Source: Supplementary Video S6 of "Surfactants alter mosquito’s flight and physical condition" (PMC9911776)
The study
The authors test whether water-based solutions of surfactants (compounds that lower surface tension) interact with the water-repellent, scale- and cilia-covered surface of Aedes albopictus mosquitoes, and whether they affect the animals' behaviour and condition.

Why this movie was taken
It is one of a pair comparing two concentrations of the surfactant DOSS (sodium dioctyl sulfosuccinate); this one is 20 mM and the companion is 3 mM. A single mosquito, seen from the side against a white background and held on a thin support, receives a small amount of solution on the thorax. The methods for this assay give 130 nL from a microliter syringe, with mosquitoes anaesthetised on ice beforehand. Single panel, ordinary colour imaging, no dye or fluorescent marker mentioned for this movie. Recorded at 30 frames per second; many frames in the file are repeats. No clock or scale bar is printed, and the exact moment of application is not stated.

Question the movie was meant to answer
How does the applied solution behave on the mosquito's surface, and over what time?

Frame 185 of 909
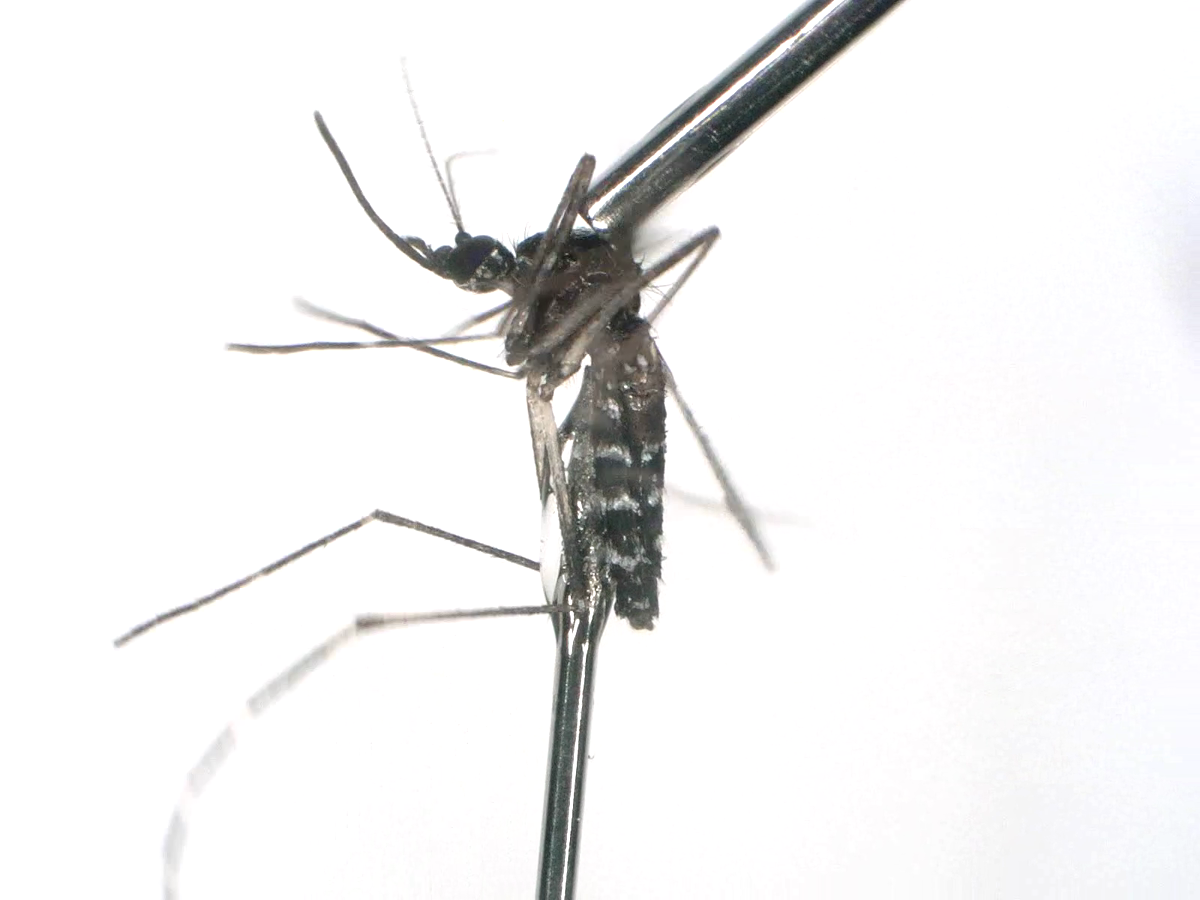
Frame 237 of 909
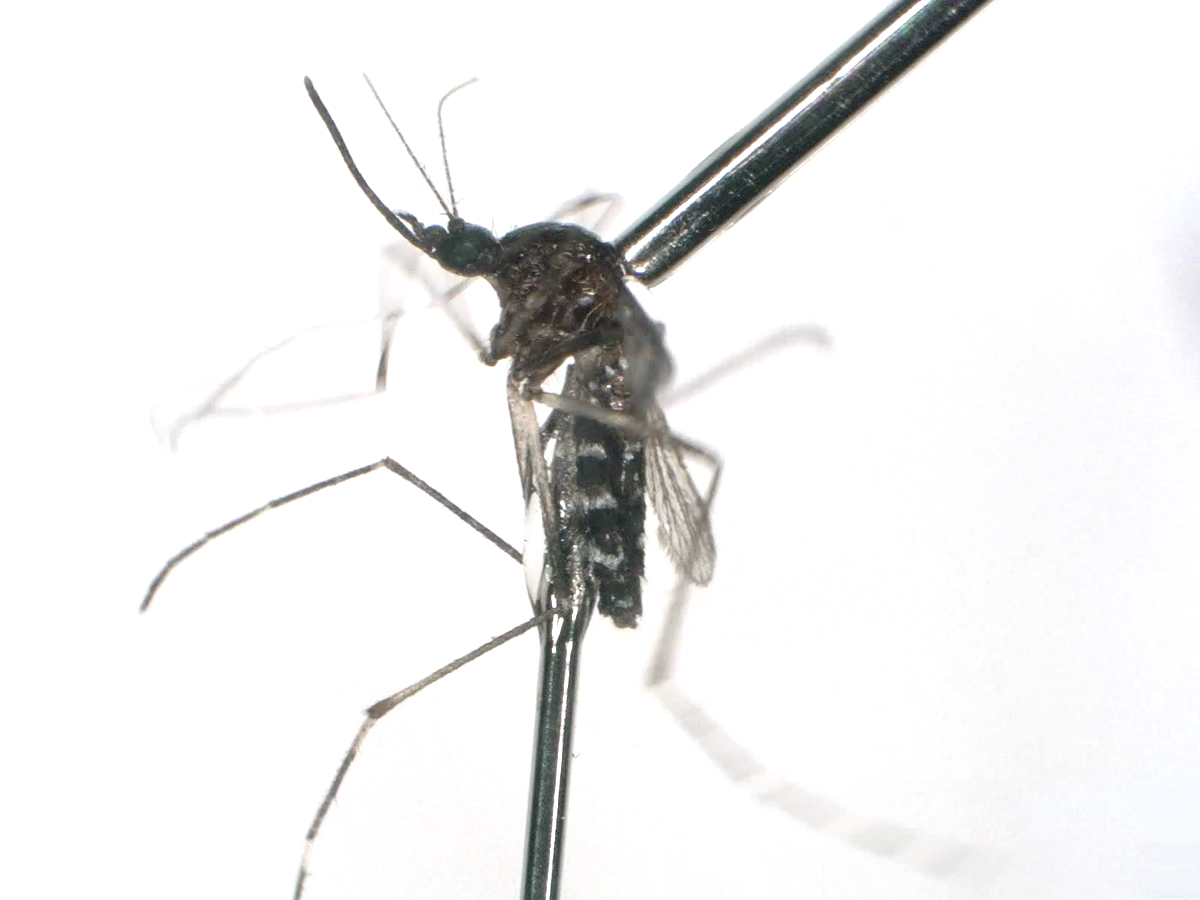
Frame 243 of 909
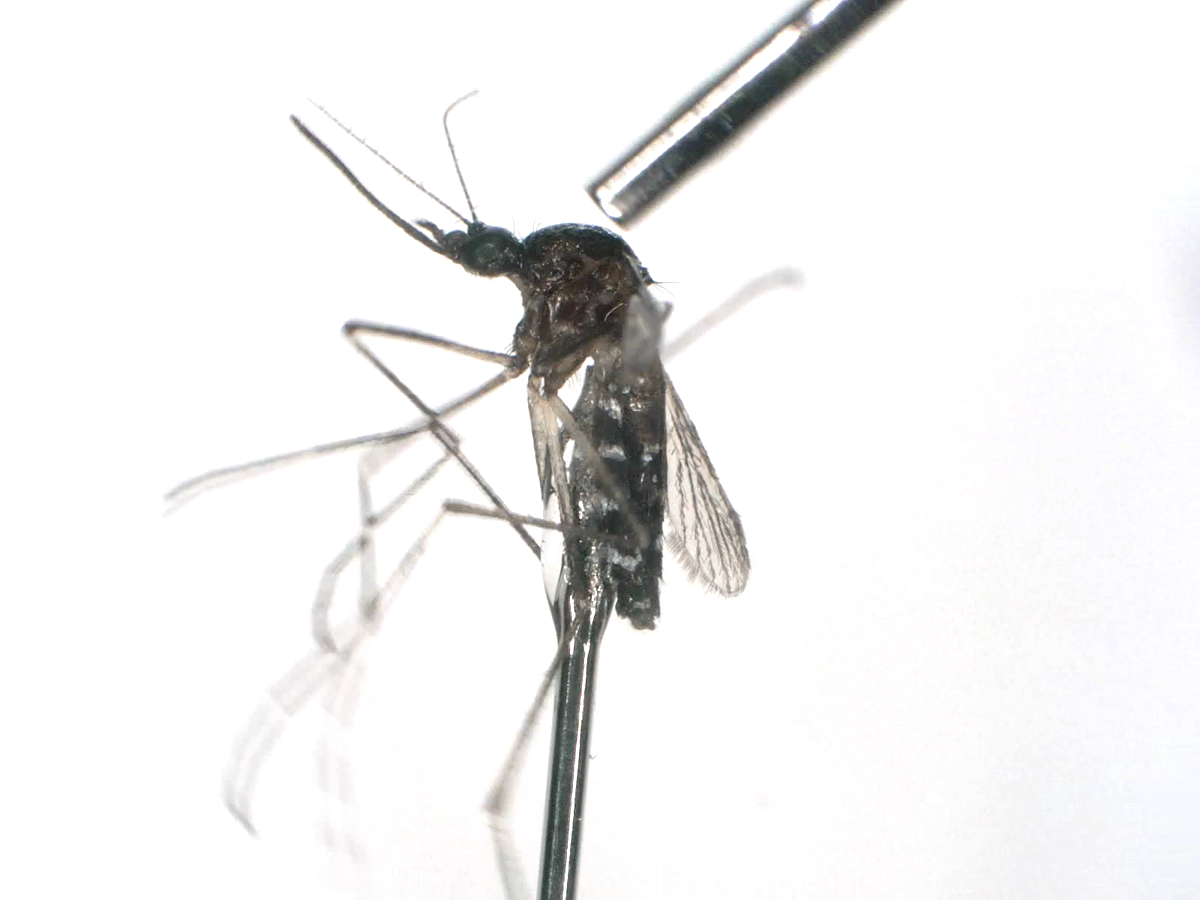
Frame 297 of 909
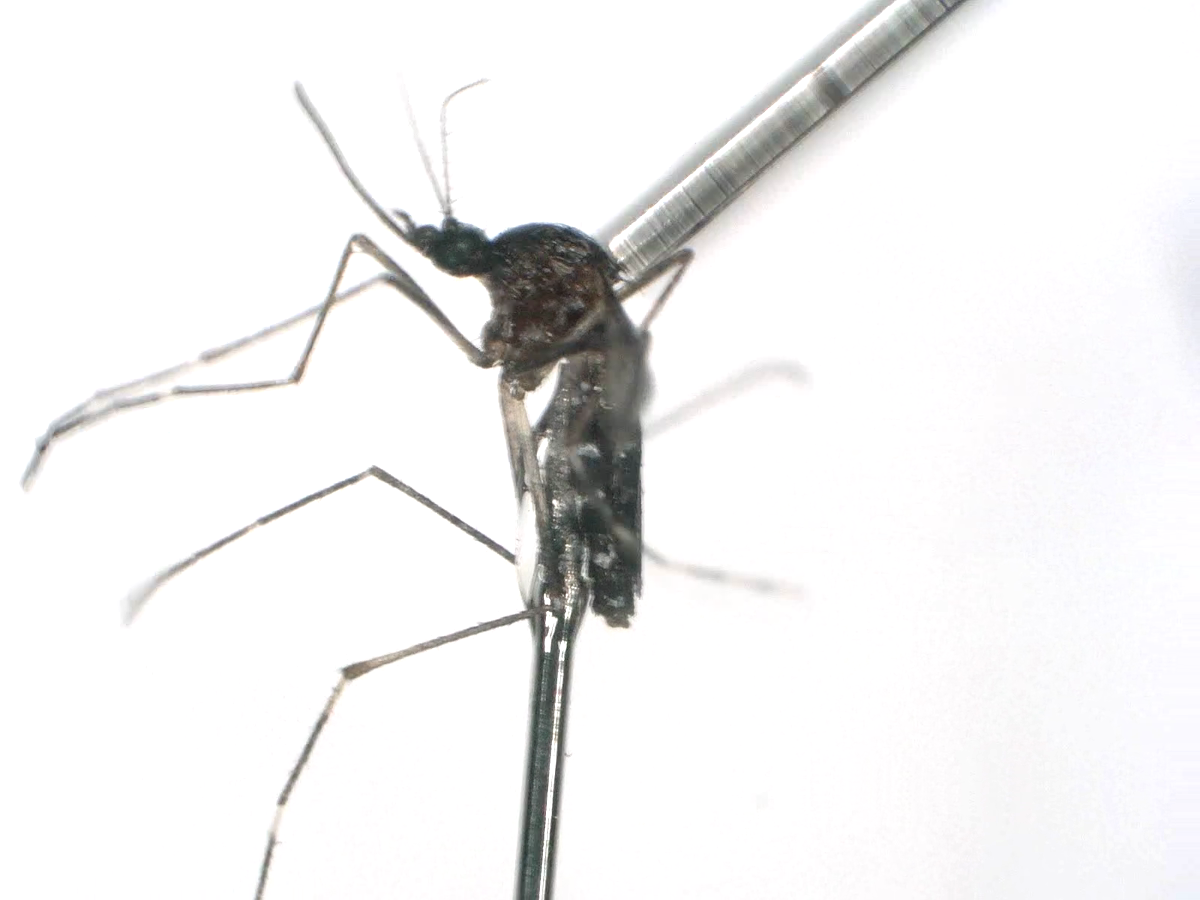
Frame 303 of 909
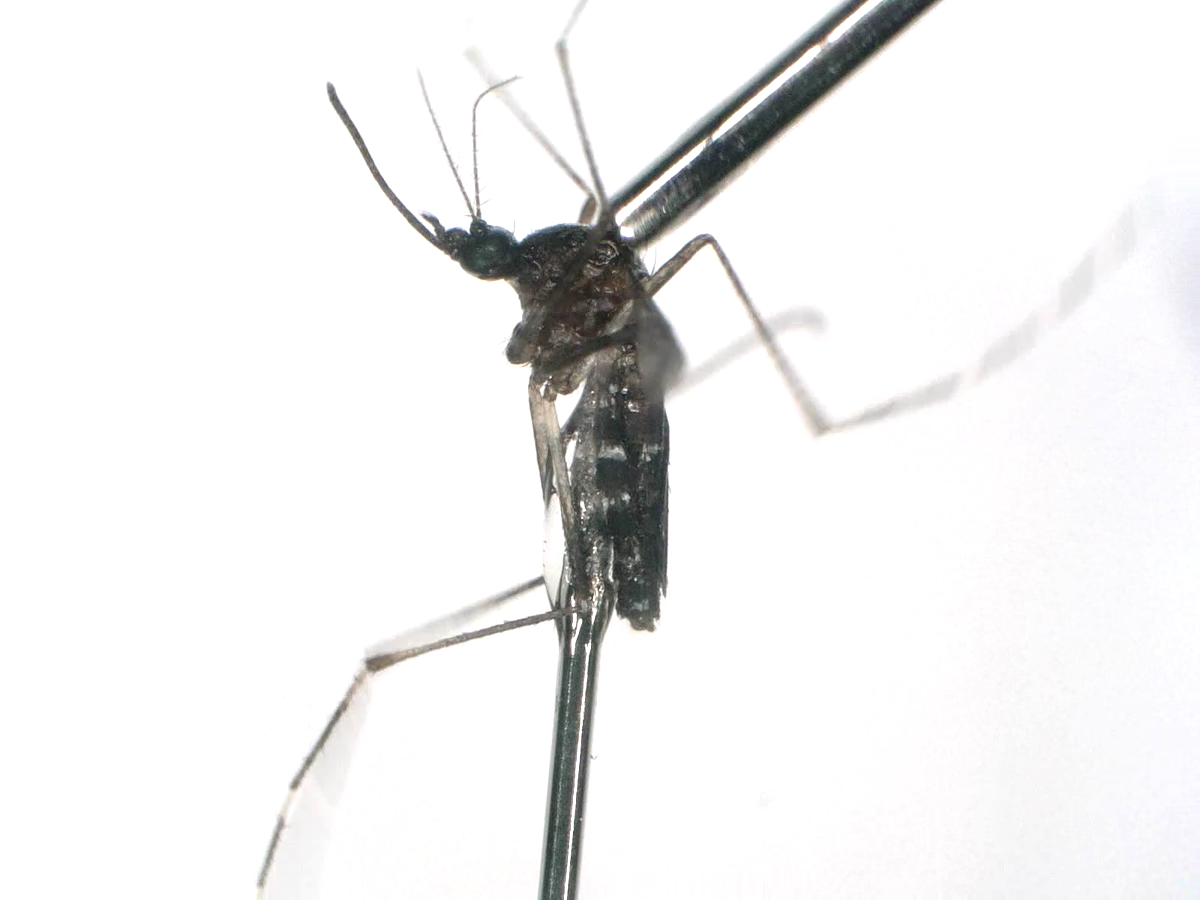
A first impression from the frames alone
The near wing collapses into a narrow wedge bound to a leg and never reopens. Seen: by about frame 206 to 243 the near wing, which had been beating, becomes a short dark wedge with a leg's tarsus projecting beyond its tip. The pair is raised and lowered together (for example frames 325 to 343 and 360 to 437) and keeps its shape after the needle leaves, to frame 899. Established: thin wet membranes can fold and adhere by capillary force. Inference: the film turns the wing into a wet sheet glued to a leg, a mechanical route to flight loss that needs no toxicity. Foreshortening and defocus exaggerate the narrowing.

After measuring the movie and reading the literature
Wetted mosquito wing stays along its leg
In the one mosquito filmed with the stronger soapy solution, one wing came to lie along a leg and kept that position as the leg moved, and the other wing closed against the belly, but whether liquid holds them, and whether the first wing is really folded, cannot be settled from one view.

What is missing comes first. This view has no water or dry-needle control and no second angle, and the one comparable movie, 3 mM DOSS, shows no leg-bound wing (0 of 1). The finding therefore rests on one wing in one animal.

Scales and fine hairs normally keep a mosquito dry. Before wetting, both wings lie edge-on along the back (159-167). During kicking, the near wing reappears at 189-191 as a blade with a tarsus beyond its tip, earlier than first reported. In clear frames one femur runs to a knee at the wing edge, the tibia forms the wedge's lower border, and the tarsus leaves its tip. Wedge tip and tarsus rise and fall together (r = 0.95, 8 hand-picked frames), but the tip was picked where the tarsus emerges, so part of that is the leg correlated with itself. Contact is hidden in 203-229 and 359-397; the same arrangement returns afterwards. From 459 to 899 the wedge shifts about 4 px, but the animal is then almost still, so failure to reopen is barely tested.

The wedge is short mainly because it points at the camera: wing and tibia are both shortened to about half. Its chord, mostly 41-55 px, is below the 70-80 px of the flat opposite wing at two frames, but that wing also read 51-71 px at frame 255. Folding is possible, not shown.

The opposite wing, still beating at 207, lay flat until 275 and closed against the abdomen by 285 (3118 to 221 dark pixels), absent in 10 of 10 later sampled frames. White abdominal bands were still visible at 283, so a return to rest remains a serious rival to sticking.

In the 3 mM movie a wing also looks narrower and hooks at its tip while a nearby leg moves freely. Apparent narrowing does not need a leg. The spray movies are too coarse to help.

Capillary adhesion of a wet wing to a wet leg is the best account, about 65%, inferred. That it explains flight loss is not supported: the paper's flight-simulator mosquitoes had no legs, yet DOSS stopped one or both wings, which appear as thin rods. The authors already attribute falling partly to wing wetting, and Fig 3b pictures this wedge without comment. What is left as new is a small descriptive detail, n = 1. Two-view filming with water and dry-needle controls would settle it.

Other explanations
1. Perspective only: flat wing pointing at the camera with a leg merely alongside. For: shortness fully explained by foreshortening; tips defocused; coupling measure partly circular. Against: tibia edge, wedge and tarsus keep their relation in every clear posture from 191 to 899. About 12% for no attachment; about 50% for no fold.
2. Mechanical hooking, or a leg resting on or under the wing, no liquid. For: the leg was kicking at the needle; no dry-needle control. Against: timing with the spreading film. About 15%.
3. Active folding or rest posture. For: both wings were edge-on at rest at 159-167 before this, and the other wing's closing at 273-285 happens while the white abdominal bands are still visible at 283, so abdominal wetting may not yet be complete. Against: the near wing does not return to its resting line. About 8% for the near wing, about 40% for the other wing.
4. Toxicity or suffocation: may explain the later stillness, but not a wing lying along a leg at frame 191 while the legs are active.

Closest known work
Nearest opened: PMC9911776, the source. Same: DOSS wets and immobilises wings, and Fig 3b pictures this wedge. Left as new: only the description that a wing can lie bound along the animal's own leg, n = 1.
PMC7468126 (opened, selected passages): capillary pull of wetting oils on Aedes albopictus tarsi, up to about 87% of body weight. Same: capillary force on mosquito legs. Differs: leg on a liquid-coated surface and escape, no wing-leg adhesion.
PMC12082841 (opened, selected passages): drops fold thin films; general principle only.
PMC3173396 and PMC5109466 (search abstracts only, not opened): anti-wetting termite wings; leafhoppers trapped by droplets.
From memory only, not found by search, untested: a physics paper on fog or drops folding isolated mosquito wings (Dickerson and colleagues, about 2015); if as recalled, capillary wing folding is already known.

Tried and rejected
Shortness as collapse: rejected, since wing and tibia are shortened by about the same factor (by eye). Repeated or spliced frames as the source of the static shape: rejected for kept frames. Leg binding as the necessary route to flight loss: rejected, since legless animals also fail. Chord as proof of folding: not accepted, because ranges overlap (other wing 51-71 px at 255) and the profile is unstable in S7 (frame 61 reads 31-48 px while the wing is flat; 301-401 may include a leg). Seven or eight literature queries found no wing-leg adhesion under surfactant; this covers open PubMed Central titles and abstracts only.

